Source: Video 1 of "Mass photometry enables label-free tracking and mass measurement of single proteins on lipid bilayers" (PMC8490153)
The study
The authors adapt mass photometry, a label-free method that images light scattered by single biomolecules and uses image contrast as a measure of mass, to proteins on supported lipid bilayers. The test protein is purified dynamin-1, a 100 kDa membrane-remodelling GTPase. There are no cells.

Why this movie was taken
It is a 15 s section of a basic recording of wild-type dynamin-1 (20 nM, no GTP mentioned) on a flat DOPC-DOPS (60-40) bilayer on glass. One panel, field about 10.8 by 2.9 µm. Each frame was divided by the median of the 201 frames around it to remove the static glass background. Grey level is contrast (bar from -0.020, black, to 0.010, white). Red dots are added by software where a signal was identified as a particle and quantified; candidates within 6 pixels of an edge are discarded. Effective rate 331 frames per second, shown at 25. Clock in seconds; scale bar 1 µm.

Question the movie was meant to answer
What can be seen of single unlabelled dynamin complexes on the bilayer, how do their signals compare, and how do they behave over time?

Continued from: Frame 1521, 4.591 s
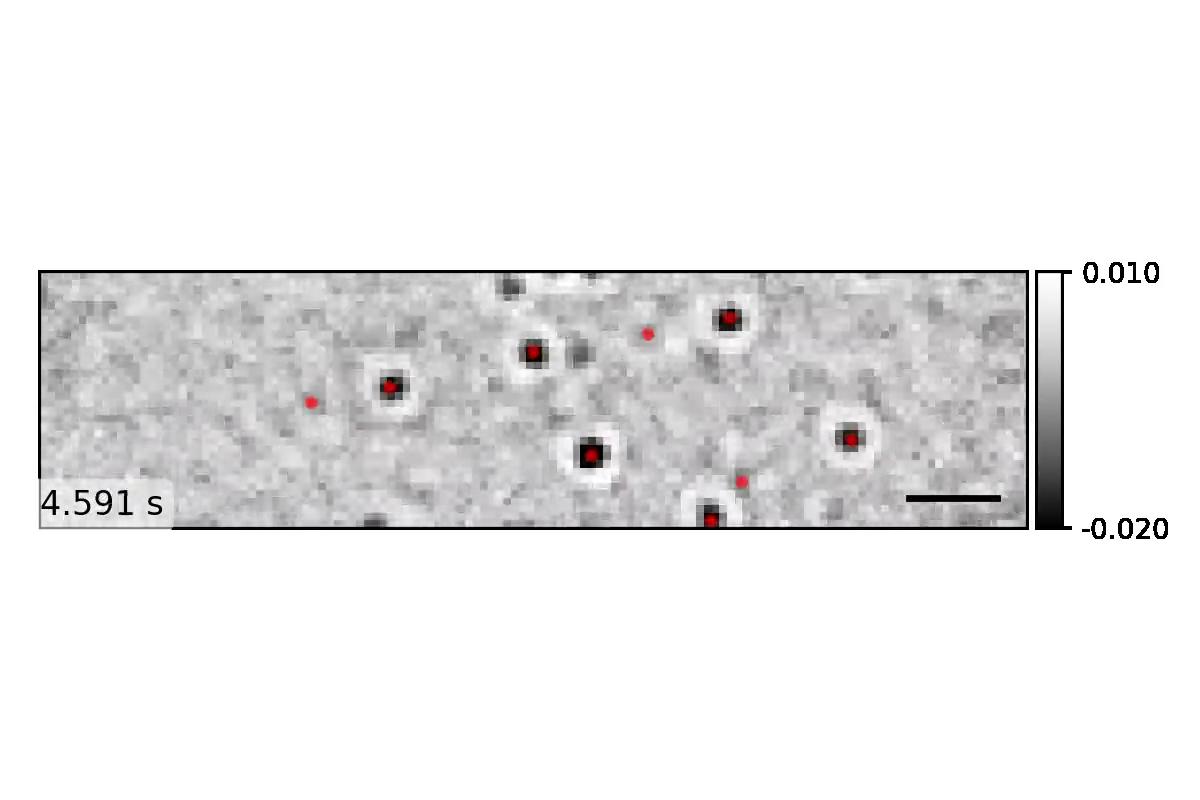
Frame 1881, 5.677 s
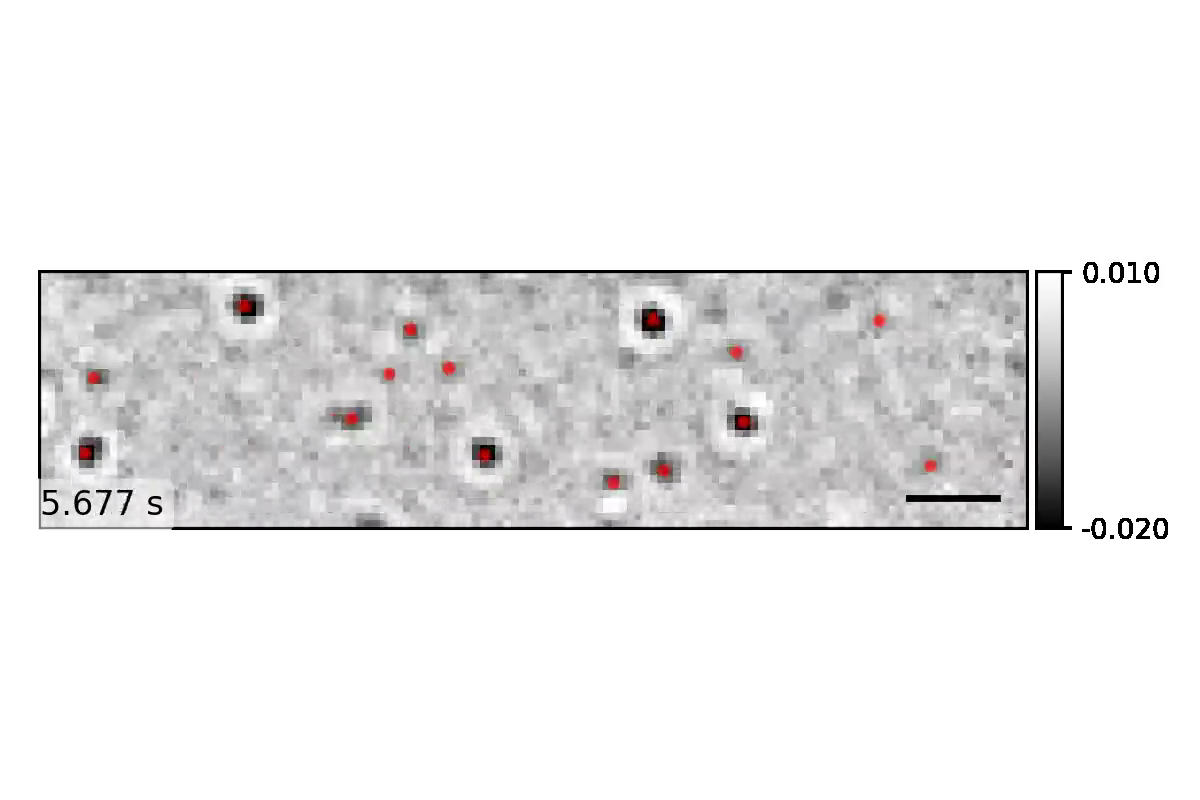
The heaviest dynamin complex stays bound for another half second and may then lose part of its mass. It links from the previous note to 5.161 s at roughly 0.3 µm²/s, drifting 0.8 µm. At the next look a weaker signal lies at its place, with an intermediate one 0.6 µm away that had no clear predecessor, and by 5.242 s nothing comparably heavy remains near. Splitting would fit, but one contrast rises again in between, so swapped neighbours or unbinding are not excluded.

Two strong complexes then close from about 1 µm to 0.4 µm at 5.378 s and are 0.85 µm apart one look later, another encounter without visible merger.

The scatterer near the lower centre remains held. Its signal sits at varying sides of a pale median imprint that stays at the point seen since the start, where free diffusion at 0.5 µm²/s would have carried it several micrometres by now. A bilayer defect could hold it.

Marks rise from 9 to 15 after fluctuating between 4 and 15. The increase is in faint signals, while strong ones go from six to five, so small oligomers or noise explain it better than growth into large assemblies. One mark beside a bright disc seen only at 4.944 s may be false, so marks can overcount too.

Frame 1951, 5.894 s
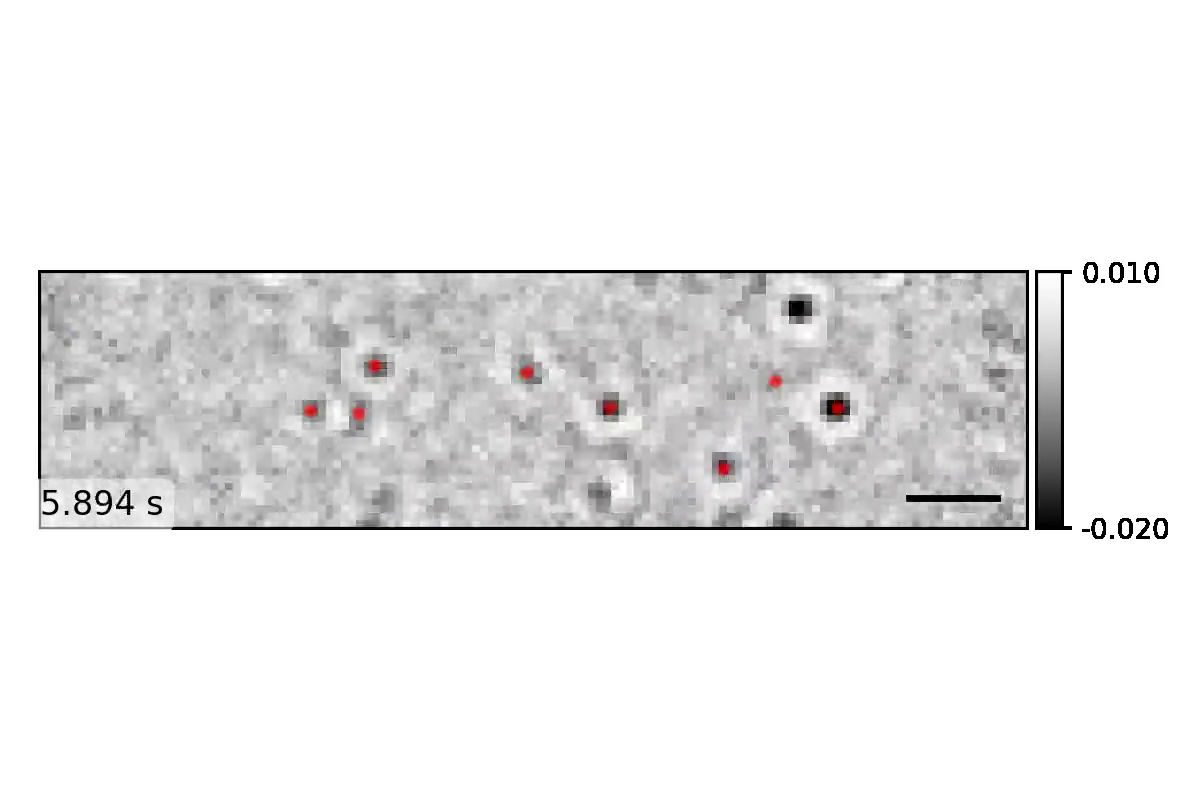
One scatterer remains confined near the lower centre while the mobile population turns over around it. Its signal hops by about 0.1 to 0.25 µm around an almost fixed pale imprint, at the same point as in the first frame, now nearly 6 s ago. An object rattling on a tether, at a bilayer defect or on a sticky patch fits this better than chance visits. Since the median partly cancels a lingering particle, its weak contrast may underestimate its mass, and it need not be dynamin: a lipid vesicle remnant would look similar.

Free complexes still diffuse: a near-black one by the upper edge and another in the left half each give roughly 0.5 µm²/s over about 0.15 s. The left one then vanishes by 5.840 s, over 1 µm from any edge, while a near-black complex appears right of centre, over 1 µm from any comparable spot 27 ms earlier. Unbinding and arrival are plausible, though a switch to faster motion is possible; no large fragments reveal disassembly.

Marks fall from 15 to 8, but dip to 7 and rebound to 12 between, and a near-black complex is unmarked, so net loss is unproven.

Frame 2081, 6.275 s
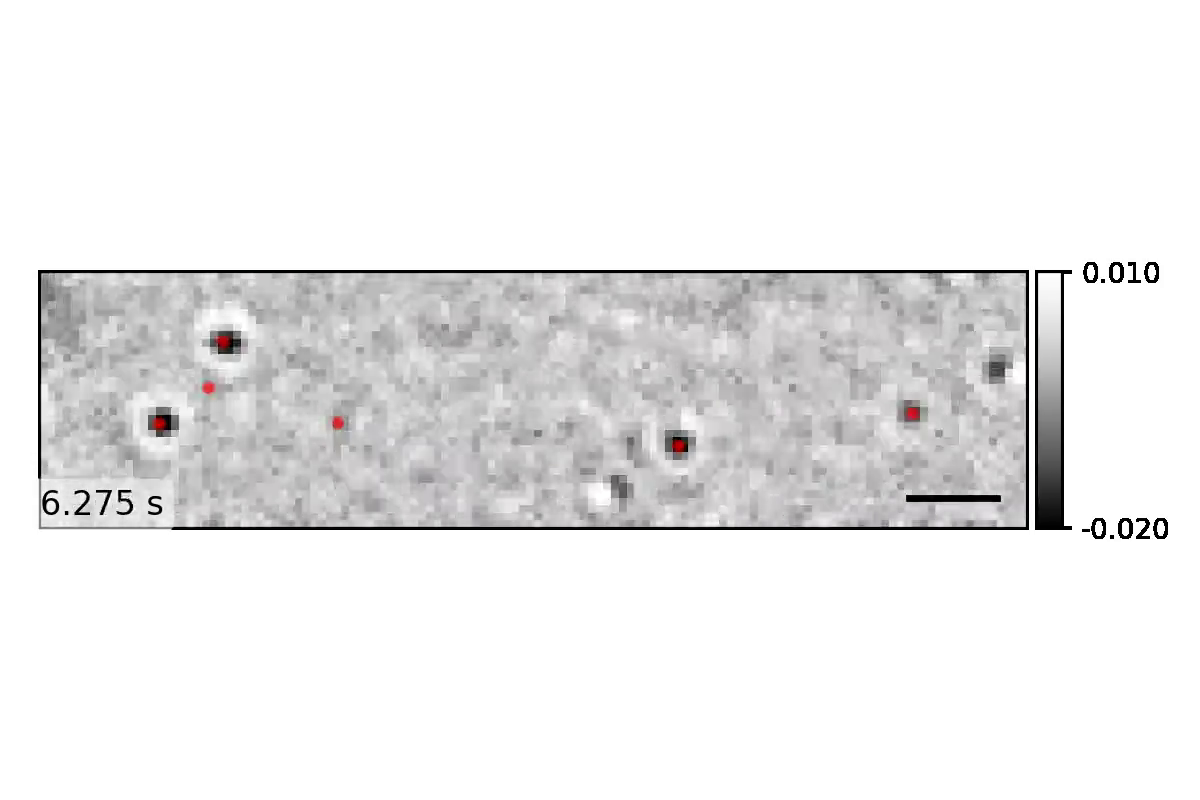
The scatterer near the lower centre is still held, and it swings around its point rather than resting on one side. Its dark signal and pale imprint swap sides between looks, and over the movie so far the displacement has taken all directions by about 0.1 to 0.25 µm. The imprint's centre hardly moves. A single object on a short tether, or loose within a small defect, fits better than hopping between separate sticky sites.

The free population turns over faster than I can follow. By 6.275 s two near-black complexes lie in the left third, where only weak or intermediate signals lay 55 ms before. Binding from solution is plausible, but fast entry across an edge cannot be excluded; growth that quickly is unlikely.

Two intermediate complexes crowd beside the held scatterer at 6.085 s and are gone from it by 6.139 s, while its imprint stays: again proximity without lasting assembly. A bright disc right of centre at 5.949 s vanishes by 6.003 s, too brief for a median imprint; it may be something passing above the bilayer. Marks go from 8 to 6 through 13, showing no net loss.

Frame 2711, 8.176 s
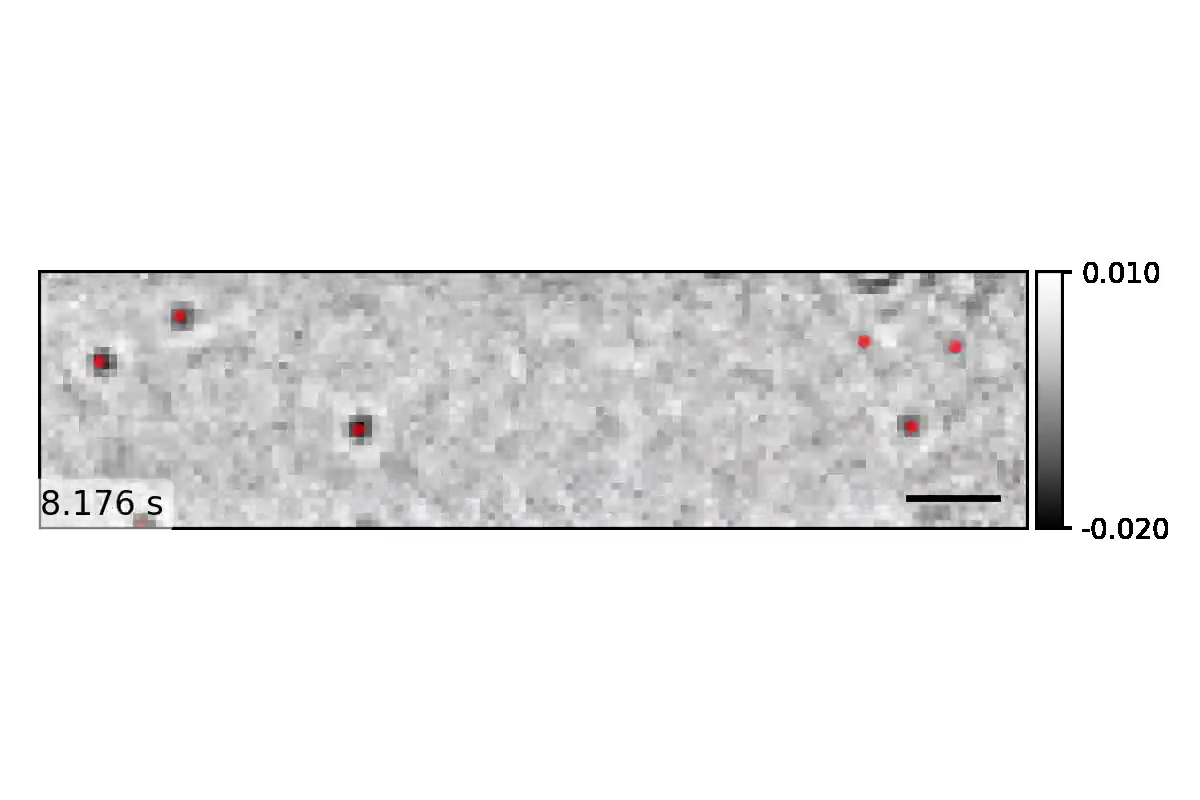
The mobile population keeps turning over, while the lower-centre scatterer is only intermittently visible. Its dark and pale pair returns at the same point at 6.981, 7.361, 7.633 and 8.067 s, and both are faint at 8.176 s. Similar quiet looks occurred before, and a held object close to its mean position is cancelled by the median, so this does not show escape or unbinding.

Two strong complexes in the left third can be linked for about 0.4 and 0.55 s at roughly 0.3 and 0.55 µm²/s, so persistence is not limited to the heaviest signals. Near-black complexes rise from three to about five at 6.601 s and thin out by 8.176 s. Two of them overlap into one elongated spot at 6.981 s and are separate again by 7.035 s, another contact without demonstrable merger. Exchange across the long edges could explain the thinning without disassembly. Marks go from 6 to 6, swinging between 2 and 15, again without a trend.

The arcs at the upper edge, seen at 7.551 s and again now, recur where I saw them near the start of the movie, so they are probably diffraction from a fixed scatterer just outside the view. A dynamin collar, known to be about 50 nm wide, could not be resolved here.

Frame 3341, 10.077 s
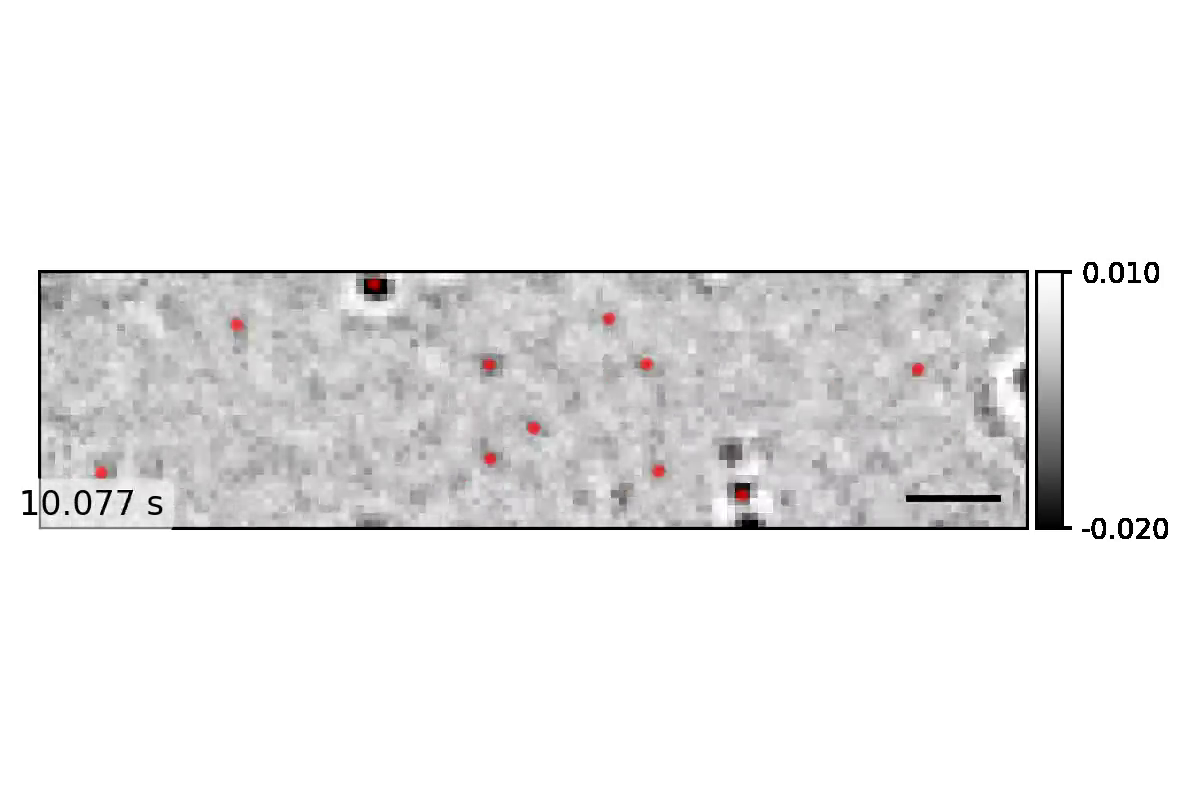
Large dynamin complexes are back in view after the sparse moment at 8.176 s, which supports exchange with surrounding membrane or fresh binding rather than breakdown of the heavy population. Near-black complexes are again present at 8.502 s, too soon for stepwise growth at 20 nM to be the likely source.

Mobility differs between complexes. Right of centre, a strong one stays for about 0.45 s at roughly 0.3 µm²/s and ends only 0.4 µm from its start, while a lighter one moves at nearly 1 µm²/s for 0.65 s. In the left half, near-black spots at 9.127, 9.453 and 9.752 s look alike, but they are not one persistent complex: the place is empty of any comparable spot in several looks between the first two, so replacement or very fast movement is needed.

At 9.453 s a weaker complex touches the left-hand one optically, yet 27 ms later nothing strong is left there, so brief overlap fits better than merger. A very strong, ringed spot at 9.317 s lasts one look and is probably something passing near the bilayer. The three closely spaced spots at the lower edge at 10.077 s are likewise probably neighbours, not a proven oligomer.

Marks range from 3 to 18 and end at 11, many of them faint, so net recruitment is unproven.

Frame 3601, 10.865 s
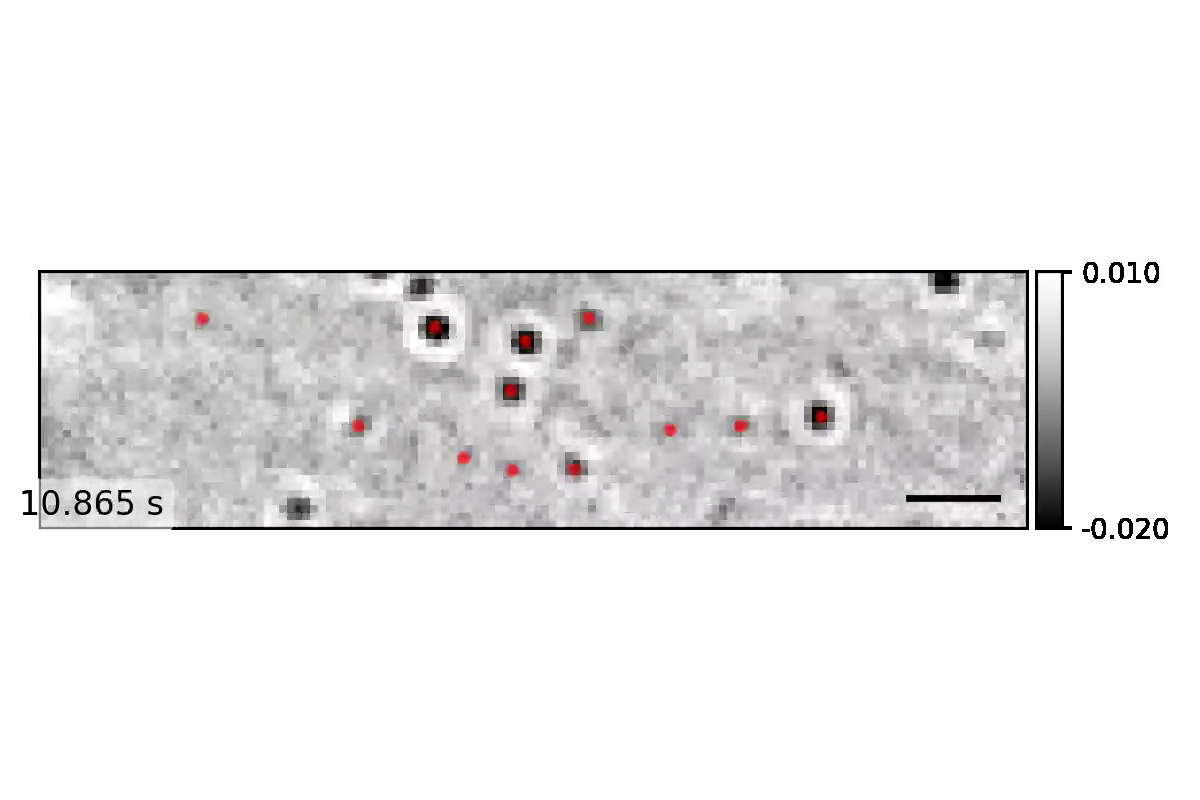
The heaviest-looking dynamin complex stays bound throughout, diffusing more slowly than most of its neighbours. A near-black spot with a strong optical ring links from the upper edge into the field in steps of up to 0.4 µm, roughly 0.3 µm²/s overall, and its apparent contrast stays near 0.025. More PH-domain contacts could add drag, though few complexes have been followed.

A weaker but still strong complex right of centre also persists. It links throughout, including the last 0.14 s when it drifts about 1.2 µm to the right in ordinary steps of 0.1 to 0.4 µm, and gives about 0.7 µm²/s. Replacement is therefore unnecessary.

Two fixed points show paired dark and pale signals: the lower-centre site, and another left of centre beneath the heavy complex. Each pair recurs within about 0.2 µm between 10.213 and 10.757 s, so lasting attachment sites in the bilayer fit better than one brief trap.

The closing central cluster forms around the heavy complex without visibly weakening it. Entry across the upper edge or fresh binding fits better than fragmentation, and the spots remain separate. Marks go from 11 to 12 with no trend in between.

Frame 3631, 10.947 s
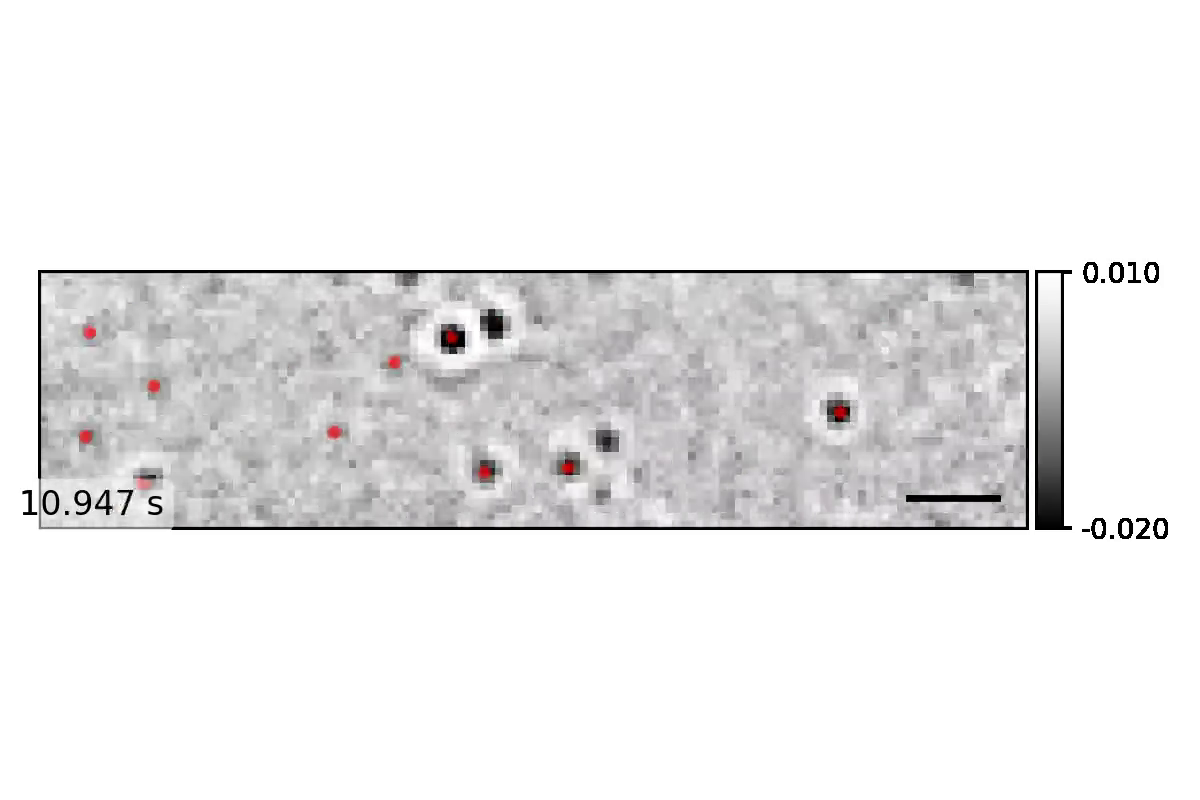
The heaviest-looking dynamin complex stays bound and is again the slowest clear one. It links through steps of about 0.02 to 0.2 µm, roughly 0.1 µm²/s, whereas its strong neighbour and the right-hand complex give about 1 µm²/s. The neighbour first drifts away, then closes to about 0.5 µm, and the two remain distinct: an approach, not demonstrable assembly.

A weaker complex near the lower centre also stays within about 0.2 µm, with a pale imprint beside it at first. My drag explanation is therefore incomplete, since something in the bilayer, perhaps a defect, may slow lighter complexes too. Three steps per track remain weak evidence.

The dark complex below the strong neighbour has no nearby counterpart after 27 ms, and another dark signal on the left lasts for one look. Unbinding and brief binding fit, but fast diffusion is possible. Marks fall from 12 to 10, yet two obvious spots beside neighbours are unmarked, so this shows no net loss.

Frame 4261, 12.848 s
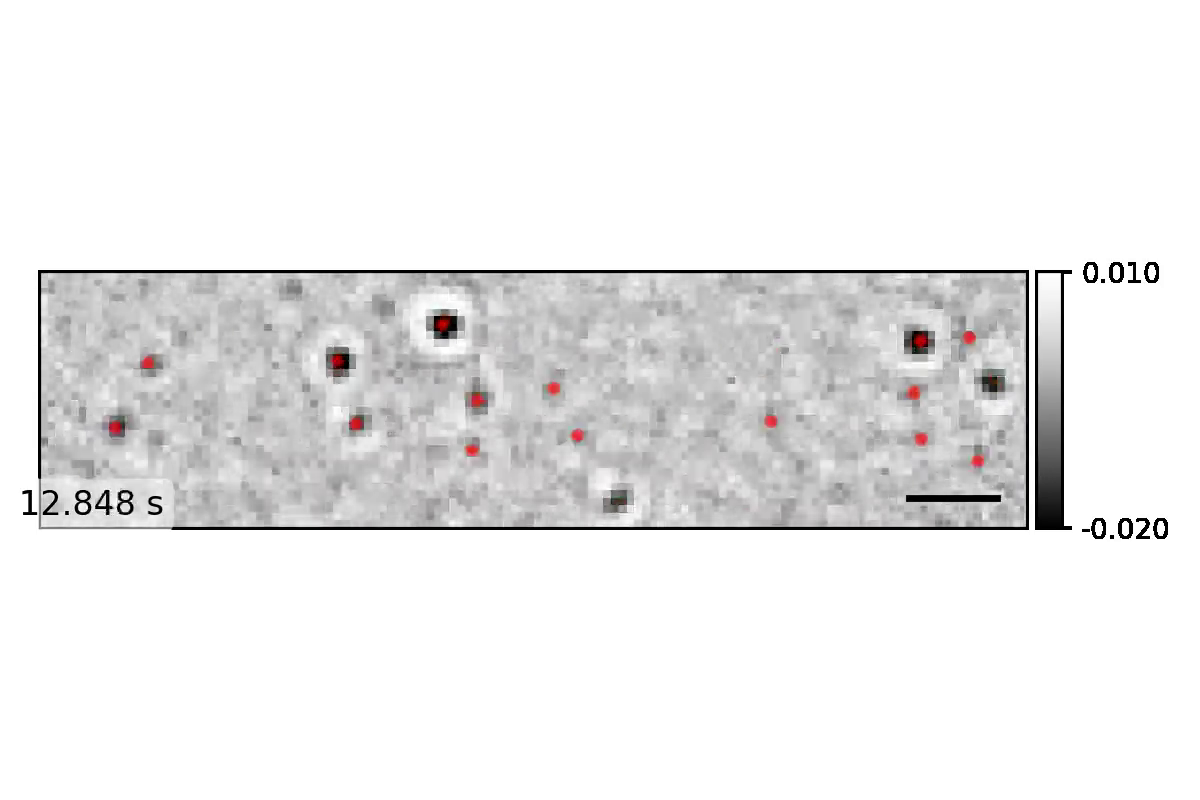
The heaviest-looking dynamin complex probably remains bound for the whole 1.9 s, consistent with multivalent lipid contacts outlasting any single PH-domain bond. It links in every look, moving up to about 0.35 µm in 27 ms, roughly 0.3 µm²/s, three times my last short estimate.

At 12.549 s an elongated double spot, its centres about 0.3 µm apart, probably contains this complex and a neighbour. By 12.603 s they are apart again and a compact heavy spot continues upward, so parting fits better than stable assembly, though the two could have been swapped there. The heavy complex, if correctly linked, ends only about 0.15 µm from its start after wandering over more than 1 µm, which looks like chance rather than confinement.

The scatterer below centre is the one held at the lower-centre point all along. Its signal, usually with a pale imprint, recurs there, and from about 12.4 s it swings out far enough to look near-black. This suggests that its weak signals earlier came from small displacements, not low mass.

Marks go from 10 to 15 through a low of 5, and many are faint, so net recruitment remains unproven.

